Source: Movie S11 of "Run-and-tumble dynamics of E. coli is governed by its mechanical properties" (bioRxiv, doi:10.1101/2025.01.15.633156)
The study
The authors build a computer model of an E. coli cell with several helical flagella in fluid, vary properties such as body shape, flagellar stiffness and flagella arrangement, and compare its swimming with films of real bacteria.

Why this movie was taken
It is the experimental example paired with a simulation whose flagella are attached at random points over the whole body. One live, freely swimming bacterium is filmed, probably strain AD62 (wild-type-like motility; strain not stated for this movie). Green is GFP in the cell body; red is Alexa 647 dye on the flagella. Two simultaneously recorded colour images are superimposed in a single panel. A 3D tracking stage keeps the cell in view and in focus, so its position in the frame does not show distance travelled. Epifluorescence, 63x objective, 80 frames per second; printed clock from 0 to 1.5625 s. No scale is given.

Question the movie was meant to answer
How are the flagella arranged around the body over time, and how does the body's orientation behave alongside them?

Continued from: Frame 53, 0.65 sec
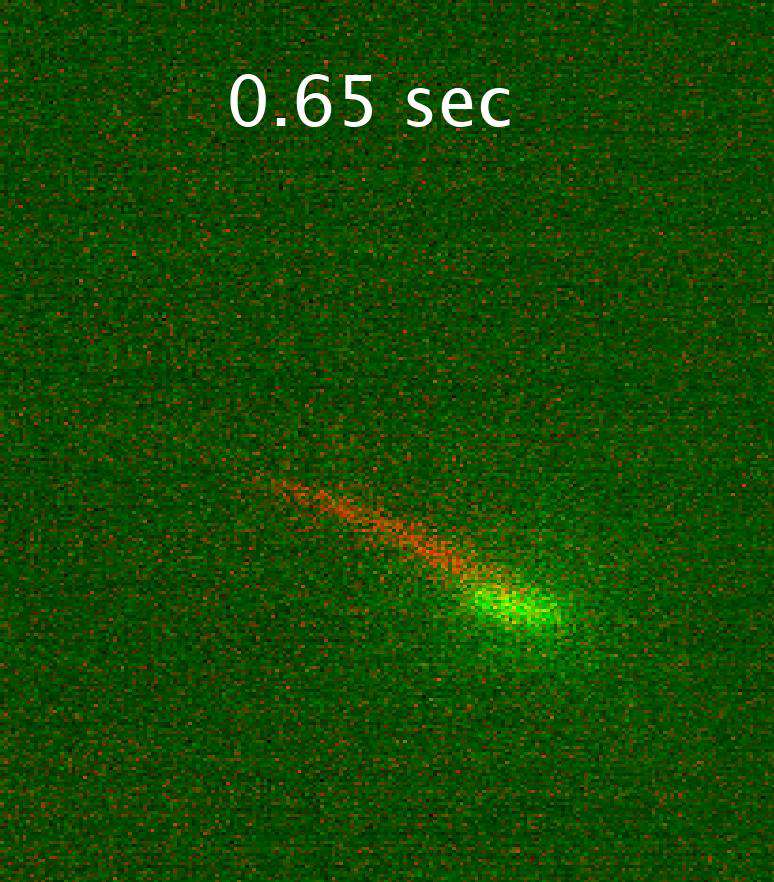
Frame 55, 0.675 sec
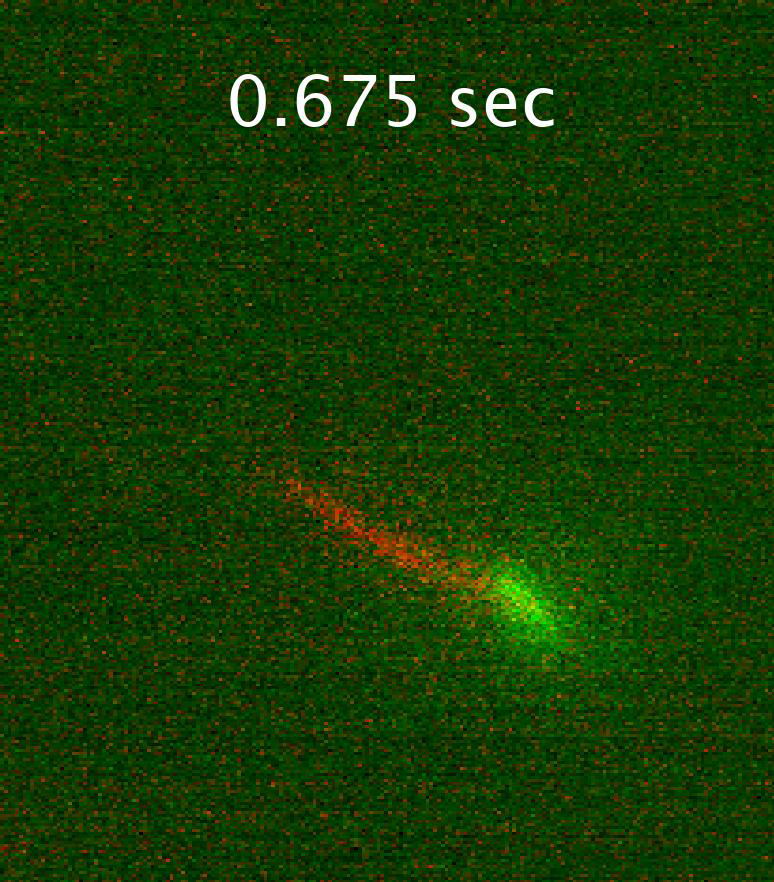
The cell's body crosses the thrust axis and swings out again on the other side, while its flagella keep driving as one bundle. The GFP-filled body first turns about 15° to become nearly collinear, then about 20–25° more in the next 12.5 ms. It ends with a bend of nearly 30° where it meets the bundle.

The Alexa 647-labelled bundle also bends: its stretch nearest the body points away from its outer part, opposite to the body's lean. As at 0.575 s, filament bases flexing under the body's swing would explain this, although part of the bundle's helical shape could look similar. No filament separates. The junction lies on the flank opposite to the one at 0.65 s, again fitting side-anchored filaments carried around by body roll.

The last lean to this side was at about 0.64 s, so the return took about 40 ms, the same interval as the return to the other side noted at 0.65 s. The wobble is keeping its faster rate.

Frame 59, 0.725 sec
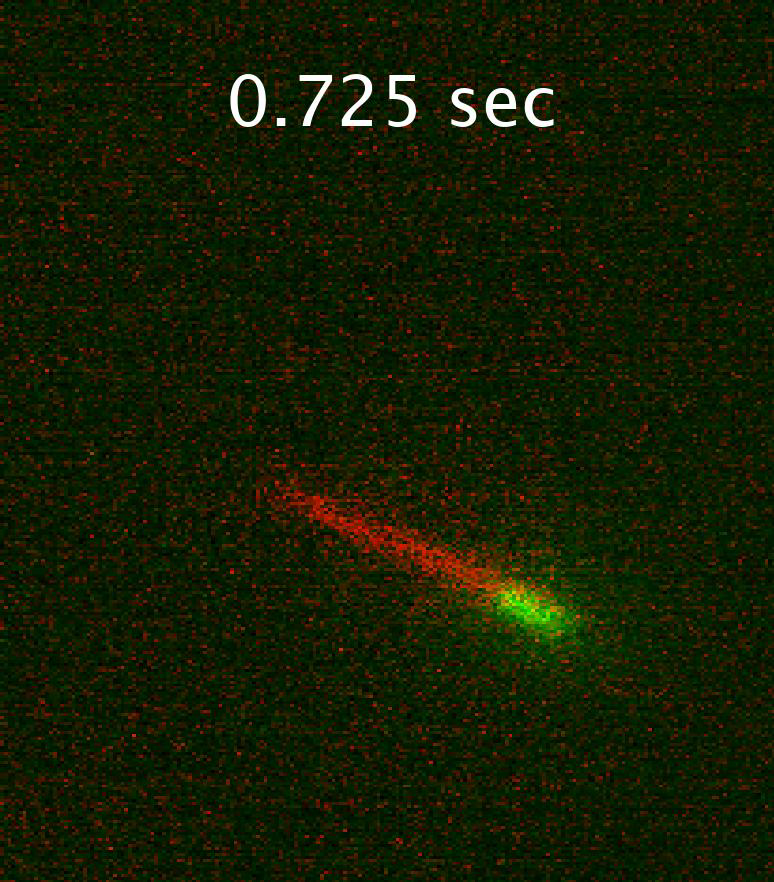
The cell completes about one more wobble cycle while its flagella keep driving as one bundle. The GFP-filled body turns about 30° to near-collinear by 0.6875 s, then leans about 15° to the other side. It swings back nearly 30° in the next 12.5 ms, well past the axis, and is nearly collinear again by 0.725 s. Similar postures recur after about 37 ms, so the wobble still runs at roughly 25 per second.

The Alexa 647-labelled bundle joins the same flank at 0.675 and 0.7125 s, but overlaps the opposite flank of the rear body at 0.6875 and 0.725 s. This matching repeat supports body roll carrying side-anchored filaments around the axis. At 0.7 s the stretch nearest the body also bends slightly the opposite way from 0.675 s, favouring flexing driven by the body over a fixed kink. The return lean is only 10–15°, so the swing is smaller, but earlier dips like this did not last. No filament separates.

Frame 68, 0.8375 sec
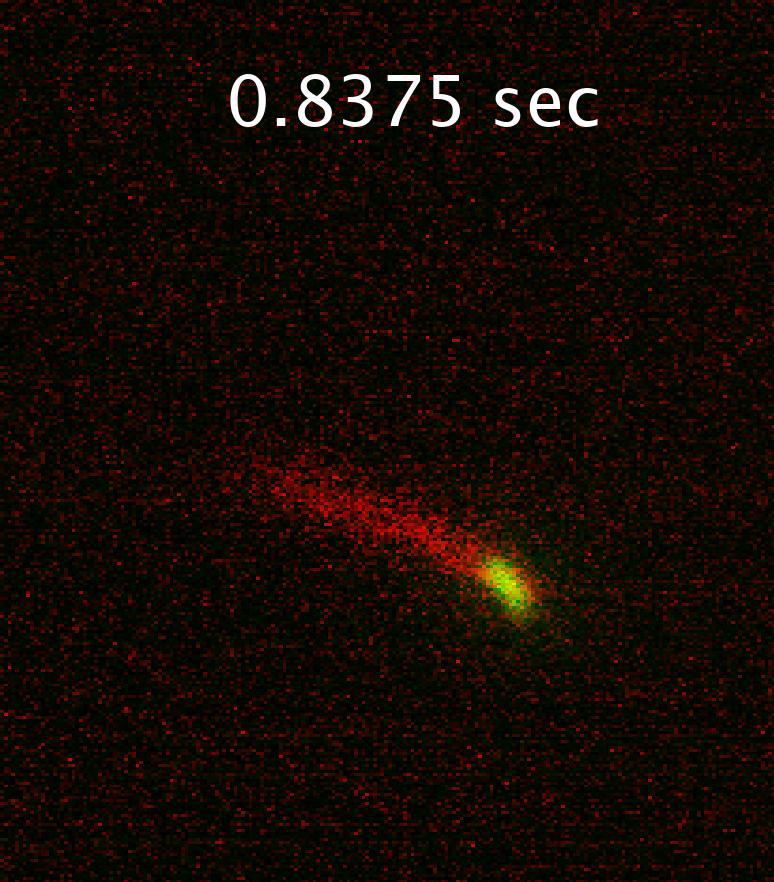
The cell widens its wobble again while its flagella keep driving as one bundle, so the smaller swing noted at 0.725 s was another brief dip. The GFP-filled body leans about 15° to one side, then 30° to the other by 0.7625 s, and swings back just over 30° to the axis in the next 12.5 ms. It passes about 10° beyond, is nearly collinear at 0.8 s, and ends leaning about 30° again, looking much shorter. Returns to this side now take about 50 and then 75 ms, so the wider wobble is again a slower one.

At 0.775 s the Alexa 647-labelled bundle shows its strongest curve so far, its stretch nearest the body lying about 25° from its outer part. It is nearly straight again by 0.8 s, as expected if the fast body swing flexes the flagella, although a view of their helical shape remains possible. The bundle now looks broader and more diffuse than at 0.725 s, so it may be loosening slightly or tilting out of focus, but no filament separates. Flagellar signal reaches almost to the body's front, consistent with side-anchored filaments, although dim GFP scaling makes this overlap easier to see.

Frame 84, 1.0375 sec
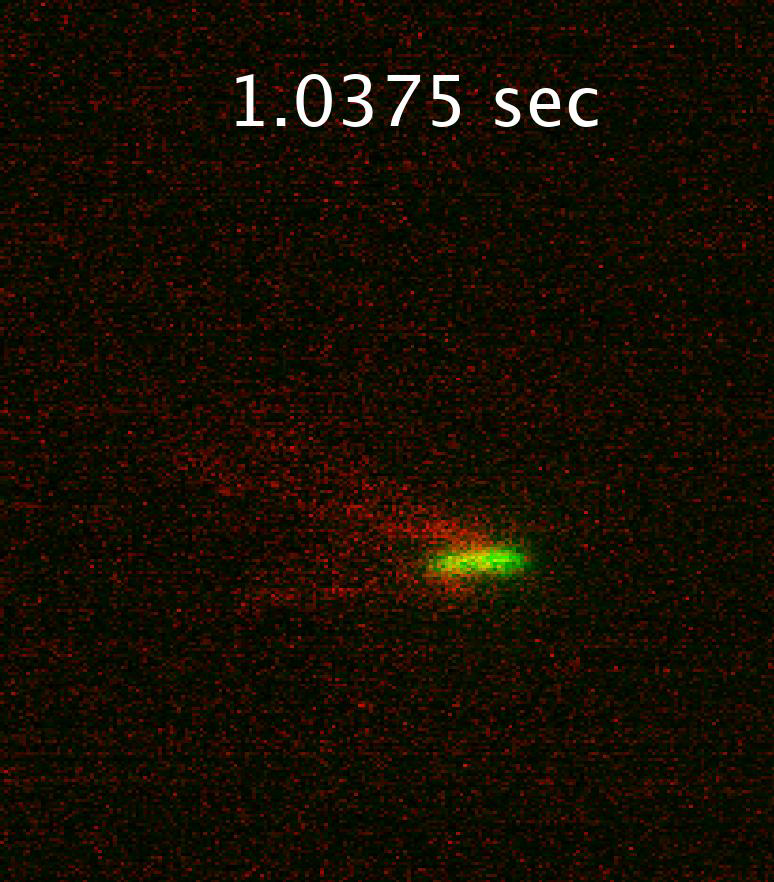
The cell's body tips right over before its single bundle comes apart, and its flagella now work as two separate groups, so the steady bundled run has ended, at least for now. At 0.85–0.8625 s the GFP-filled body shortens to a compact spot, so it probably points nearly end-on to the viewer. By 0.8875 s it lies about 65° across the bundle, with flagellar signal reaching past its end, yet the Alexa 647-labelled bundle is still one. The body swings back into line by 0.9125 s, then lies almost crosswise again from 0.925 to 0.975 s. During this second tilt the bundle frays from 0.9375 s into a wedge along the body's side. Two groups are distinct by 0.975 s, and both are present at 1.0375 s, about 30° apart, with the fainter, shorter one on the flank that had been clear. The body has swung back to point roughly along the direction between them.

One or more motors switching to clockwise would explain this as a tumble onset. Because the body tips over first, strong body wobble could also have pulled the filaments apart, or both could follow from one reversed motor still inside the bundle; rotation direction is unresolved. The larger group keeps roughly its old direction, so no full reorientation is evident. Filament groups meeting opposite flanks give the clearest evidence yet for separate anchor sites.

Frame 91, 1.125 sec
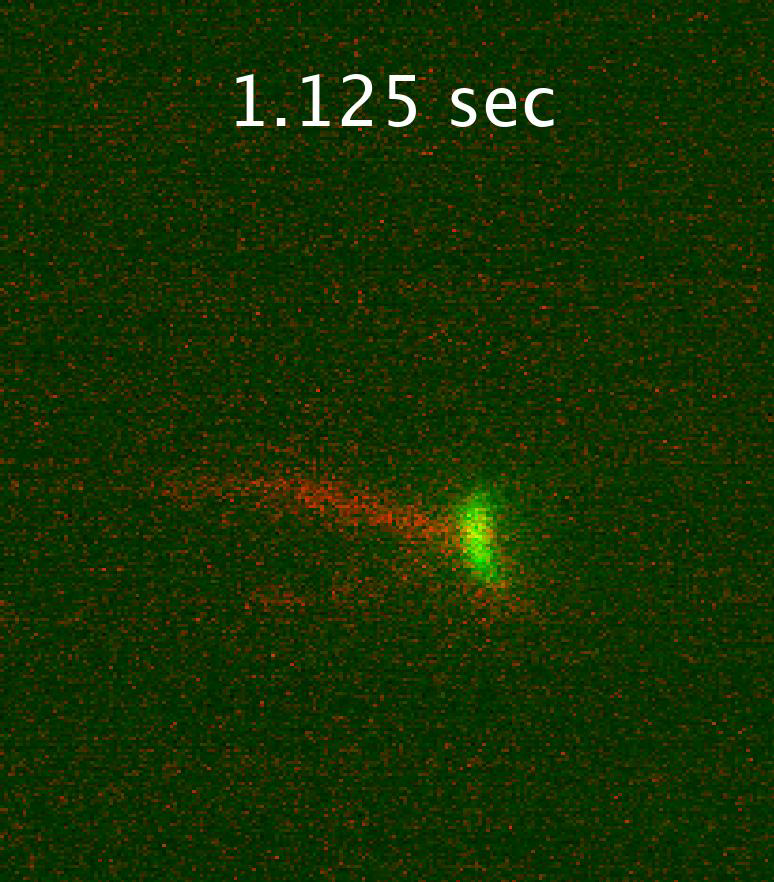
The cell keeps its flagella in two groups, and its body now makes larger turns than in the steady wobble. From 1.0375 to 1.075 s the GFP-filled body shrinks steadily to a nearly round spot, so it probably turns almost end-on to the viewer. By 1.1 s it is long again and nearly collinear with the larger group, then swings about 65° in 25 ms to lie steeply across it.

The Alexa 647-labelled larger group narrows by 1.1 s and keeps roughly its old direction, as if most filaments have gathered again. The fainter group stays apart and by 1.1125 s leads toward the body's front end, while the larger one meets the rear. At 1.125 s flagellar signal also extends past the front pole. Filaments anchored near both ends could apply opposing side forces and lever the body crosswise. This strengthens the case for a partial tumble, probably with a minority of motors reversed, though rotation direction remains unseen.

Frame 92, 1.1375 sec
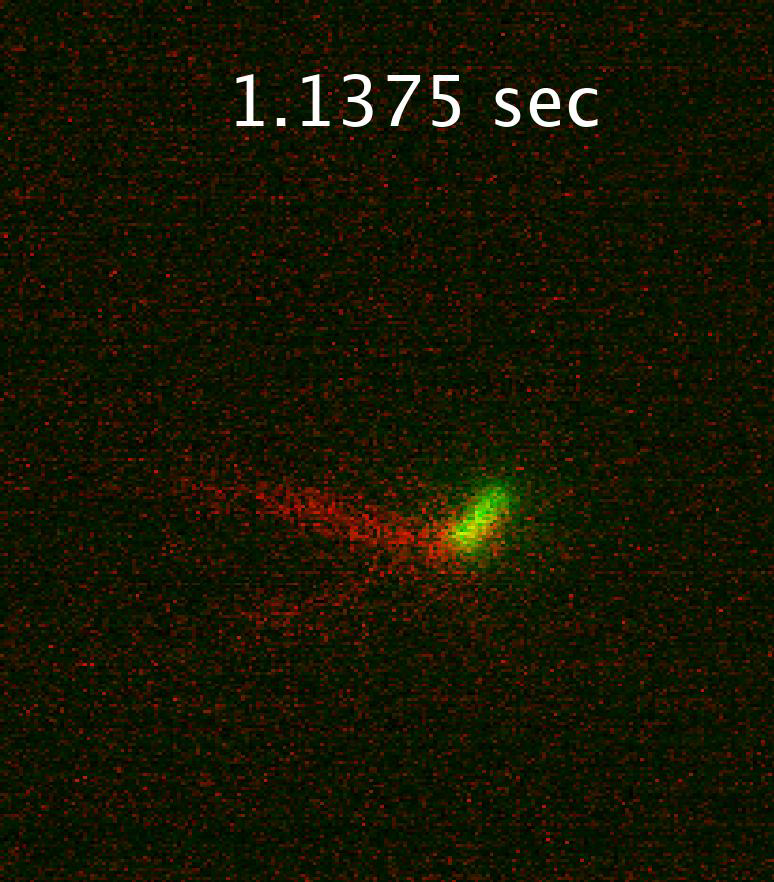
The cell stays in its split-bundle state, and its body flips from lying steeply across the larger flagellar group on one side to leaning about 60° off it on the other. If the same pole still leads, the GFP-filled body swept roughly 120–130° through the group's axis in 12.5 ms. A shorter turn of about 50° that swaps the poles is also possible, because the poles cannot be told apart. Either is a large, fast turn, probably a wide cone driven by unbalanced thrust, partly in depth.

The Alexa 647-labelled larger group turns its outer part by only about 5–10° and curves near the body. The fainter group, now about 30–35° from it, converges on the same rear end, and the signal past the other pole has gone. That weakens my suggestion at 1.125 s of filaments anchored near both ends; projection may have created it. The persistent split still favours a partial tumble, with no rebundling yet, though motor direction remains unseen.

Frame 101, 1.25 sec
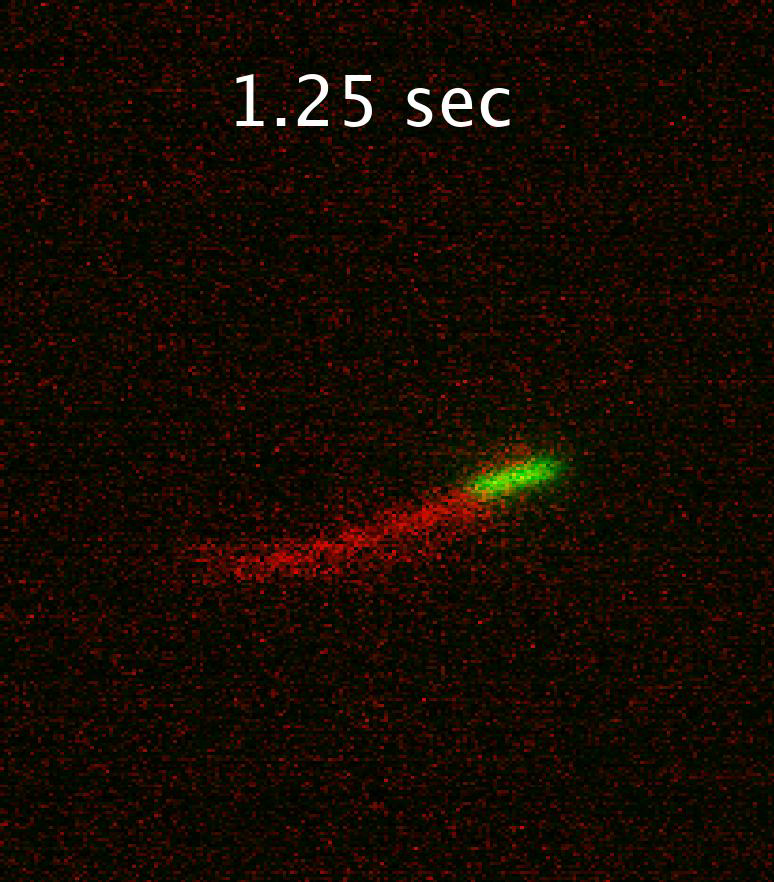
The cell draws its flagella back into one bundle, ending the split state, and sets a new thrust axis. The two Alexa 647-labelled groups still converge on the rear of the body at 1.15 s, then close into a broad wedge by 1.175 s, as the larger group swings step by step toward the fainter one. One main strand dominates by 1.2 s, with faint flagellar signal beside it, and by 1.25 s a single, gently curved tail remains. The bundle now lies roughly 30–35° from the larger group's old direction, near the course of the fainter group, so a modest reorientation has occurred.

The GFP-filled body lies almost crosswise and foreshortened at 1.2 s, then turns steadily into line over 50 ms. Recovering thrust along one axis probably levers it round through the hooks.

A split of about 0.2 s followed by rebundling in a new direction strengthens the case for a partial tumble, with reversed motors returning to counterclockwise. In other work a typical tumble lasts about 0.1 s [PMC8291660], so this one would be rather long. Motor rotation is still unseen, and hydrodynamic regathering after excessive wobble remains possible.

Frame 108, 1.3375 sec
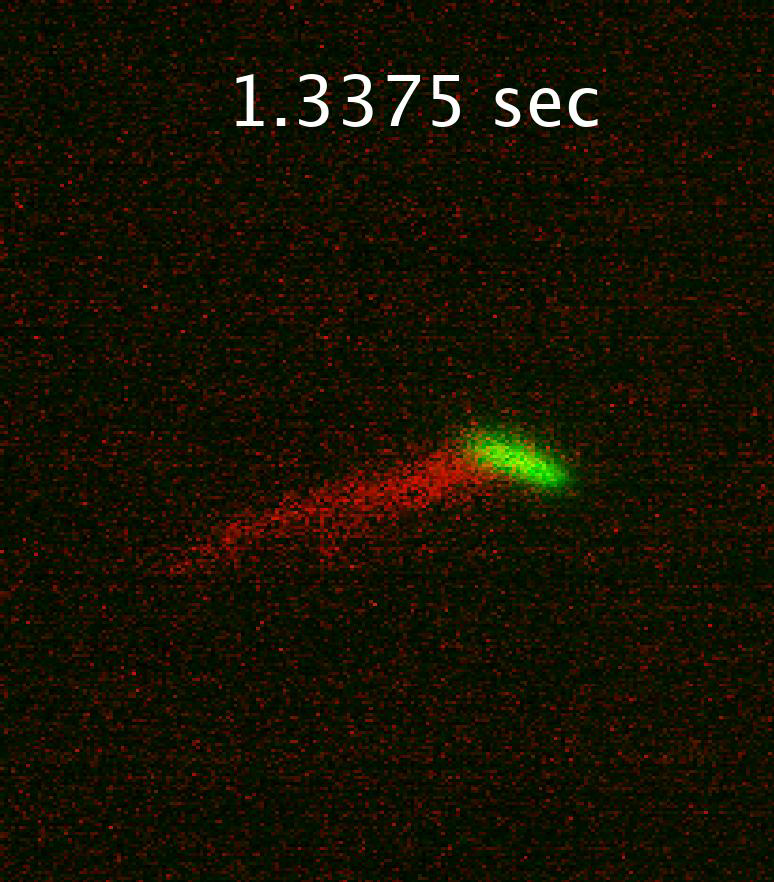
The cell resumes a run on its regathered bundle, steadily at first and then with a wide wobble again. Through 1.3125 s the GFP-filled body stays within about 15° of the bundle's overall direction without crossing it, a quiet spell of some 60 ms. It then turns about 40° in 25 ms and ends bent about 40° from the bundle. Rebundling therefore restored a common thrust axis without curing the wobble, as expected if filaments still push from off-axis anchor sites.

The Alexa 647-labelled bundle keeps its new course to within about 10°, but its curve reverses by 1.3125 s and nearly straightens by 1.3375 s. Flagella settling into the new bundle and flexing as the body swings would probably explain this, although a changing view of their helical shape could contribute. A faint flagellar patch beside the body's rear at about 1.26–1.29 s suggests that not every filament base was drawn in at once. The bundle broadens around 1.325 s and keeps a diffuse edge, so it may be loosely packed. No separate group reappears, so a second tumble is not indicated.

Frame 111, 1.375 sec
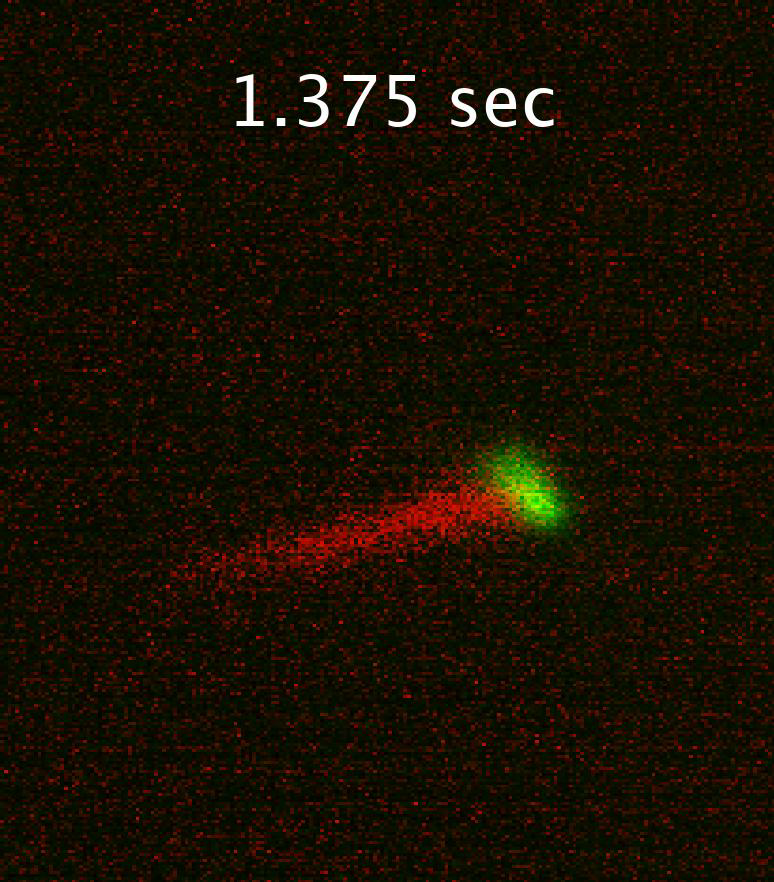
The cell's wobble widens until its body lies almost across the thrust axis, yet its flagella still work as one bundle. The GFP-filled body first swings to about 25° from the bundle and shortens, then by 1.3625 s is squat and roughly 70° off. At 1.375 s it is longer again but still about 60° off, on the side it leaned to at 1.3375 s. The shortening and blurred end suggest much of the motion is in depth, as in a wide cone. Because the poles cannot be told apart, the path between the last two postures is uncertain.

The Alexa 647-labelled bundle turns only about 5° and looks tighter, so the loosening suspected at 1.325 s has not progressed. It now meets the body's flank near mid-length, where side-anchored filaments would push strongly off-axis, although depth overlap could mimic this. A crosswise body without a split shows that wobble alone need not pull the bundle apart, modestly favouring motor reversal for the earlier split.

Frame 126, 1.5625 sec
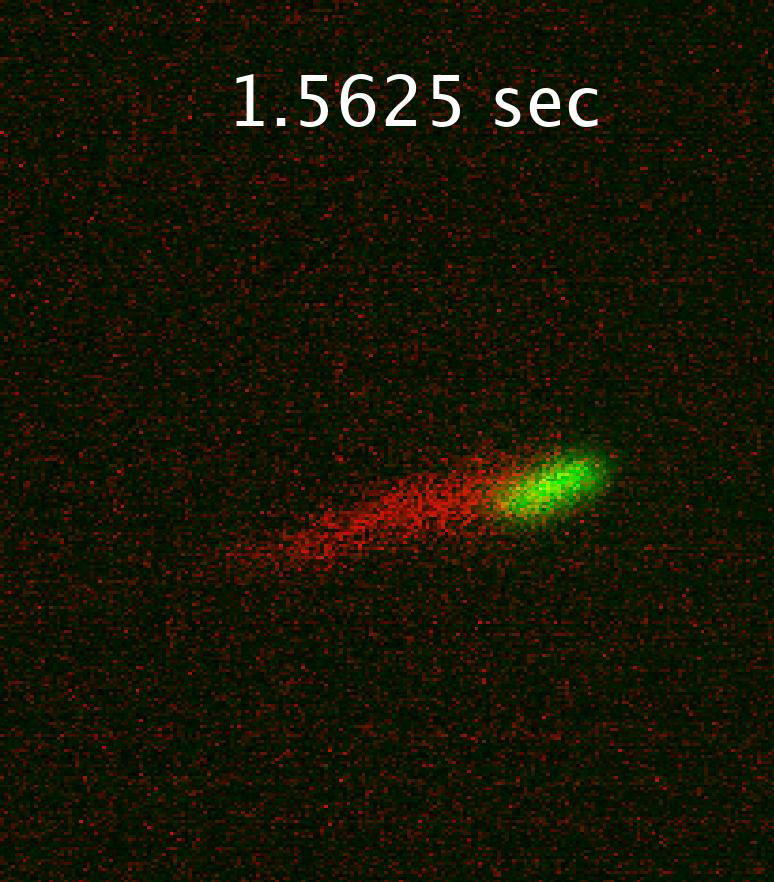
The cell recovers from its near-crosswise tilt within 25 ms and keeps running on one bundle, so that excursion was a passing extreme of the wobble and not the start of a second tumble. The GFP-filled body swings through the thrust axis to lean about 20° on the other side by 1.4 s. It then settles into a regular wobble of about 10–20° to each side, returning to the same side about every 40 ms, roughly 24 times per second. This is the narrow, fast wobble seen around 0.5 and 0.7 s, although with three or four frames per cycle the rate is approximate.

The Alexa 647-labelled bundle holds its course within about 10°, although it looks broader at the end and may be loosely packed. Its overlap reaches far along one flank at 1.5 s but lies on the other at 1.4 and 1.525 s, again fitting side-anchored filaments carried around by body roll. Over the movie, the bundle direction stayed steadier than the body's, except during the split, whose cause remains unproven without visible motor rotation.

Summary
This E. coli swims by gathering rotary-motor-driven helical flagella behind its body. From other work, counterclockwise motors form the bundle, flexible hooks link it to the body, the body counter-rotates, and a bundle pushing off-axis makes it wobble [PMC6126814].

From 0 to about 0.9 s, the Alexa 647-labelled flagella form one bundle, while the GFP-filled body repeatedly swings across its axis, often by 20–30°, and by about 60° near 0.39 and 0.89 s. This suits off-axis thrust making a rolling body trace a cone. The wobble changes pace: similar postures recur about every 40 ms at first, every 60–90 ms from 0.1 to 0.45 s, mostly every 40–60 ms until 0.76 s, then more slowly.

The body tips nearly end-on at about 0.86 s and crosswise by 0.8875 s with the bundle still whole. During a second crosswise tilt the bundle frays by 0.9375 s and is two groups by 0.975 s. The body lies steeply across the larger group again at 1.125 s. The groups close from 1.175 s into one bundle by 1.25 s, about 30–35° from the larger group's old course. A partial tumble is likely, but motor direction is unseen. The run resumes, reaches another near-crosswise tilt at 1.3625–1.375 s, recovers by 1.4 s and ends in a 10–20° wobble about every 40 ms.

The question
The movie answers partly. The flagella mostly trail as one bundle behind the body, overlapping its rear and flanks. Overlap alternates between flanks (0.6125–0.725 s), flagellar signal at times passes the leading pole (0.2–0.25 and 1.125 s), and two groups coexist from 0.975 to about 1.15 s. These patterns fit anchors scattered over the body, but no anchor is resolved and depth overlap can mislead, so random placement is not shown.

Body orientation is answered more clearly, in projection: the body wobbles strongly while the bundle holds a steadier course. In a running cell from another experimental film of the paper (Movie S1), the body stays within about 13° of its bundle; here it often exceeds 20°. Large tilts occur both with an intact bundle (0.3875, 0.8875 and 1.375 s) and a split one (1.125 s).

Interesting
1. The flank overlapped by flagella alternates with body swings (0.6125–0.725 s). Body roll may carry side-anchored filaments around the thrust axis. Confidence is moderate, given few frames per cycle. Faster 3D imaging with labelled motors and a body mark would test this.

2. The larger group swings toward the fainter one, and the new bundle forms near the fainter group's course (1.1375–1.25 s). A minority of filaments may set the new heading, or all may regather there by chance as the body turns. Confidence is low from one event. Many splits should be compared, with filaments tracked individually; a smooth-swimming cheY mutant would show whether splitting needs motor reversal.

3. Wobble size and rate vary without a visible split. Several wide spells are slow (about 0.2–0.43 and 0.76–0.84 s) and narrower ones fast (about 0.45–0.53, 0.64–0.74 and 1.4–1.56 s). Simulations of many-flagellated bacteria likewise find slower wobble at larger angles [PMC7940165]. Filament packing or hook bending may keep shifting thrust off-axis. The variation is fairly clear, its cause uncertain, and sampling limits the rates. High-speed 3D tracking and hook-stiffness mutants would test this.

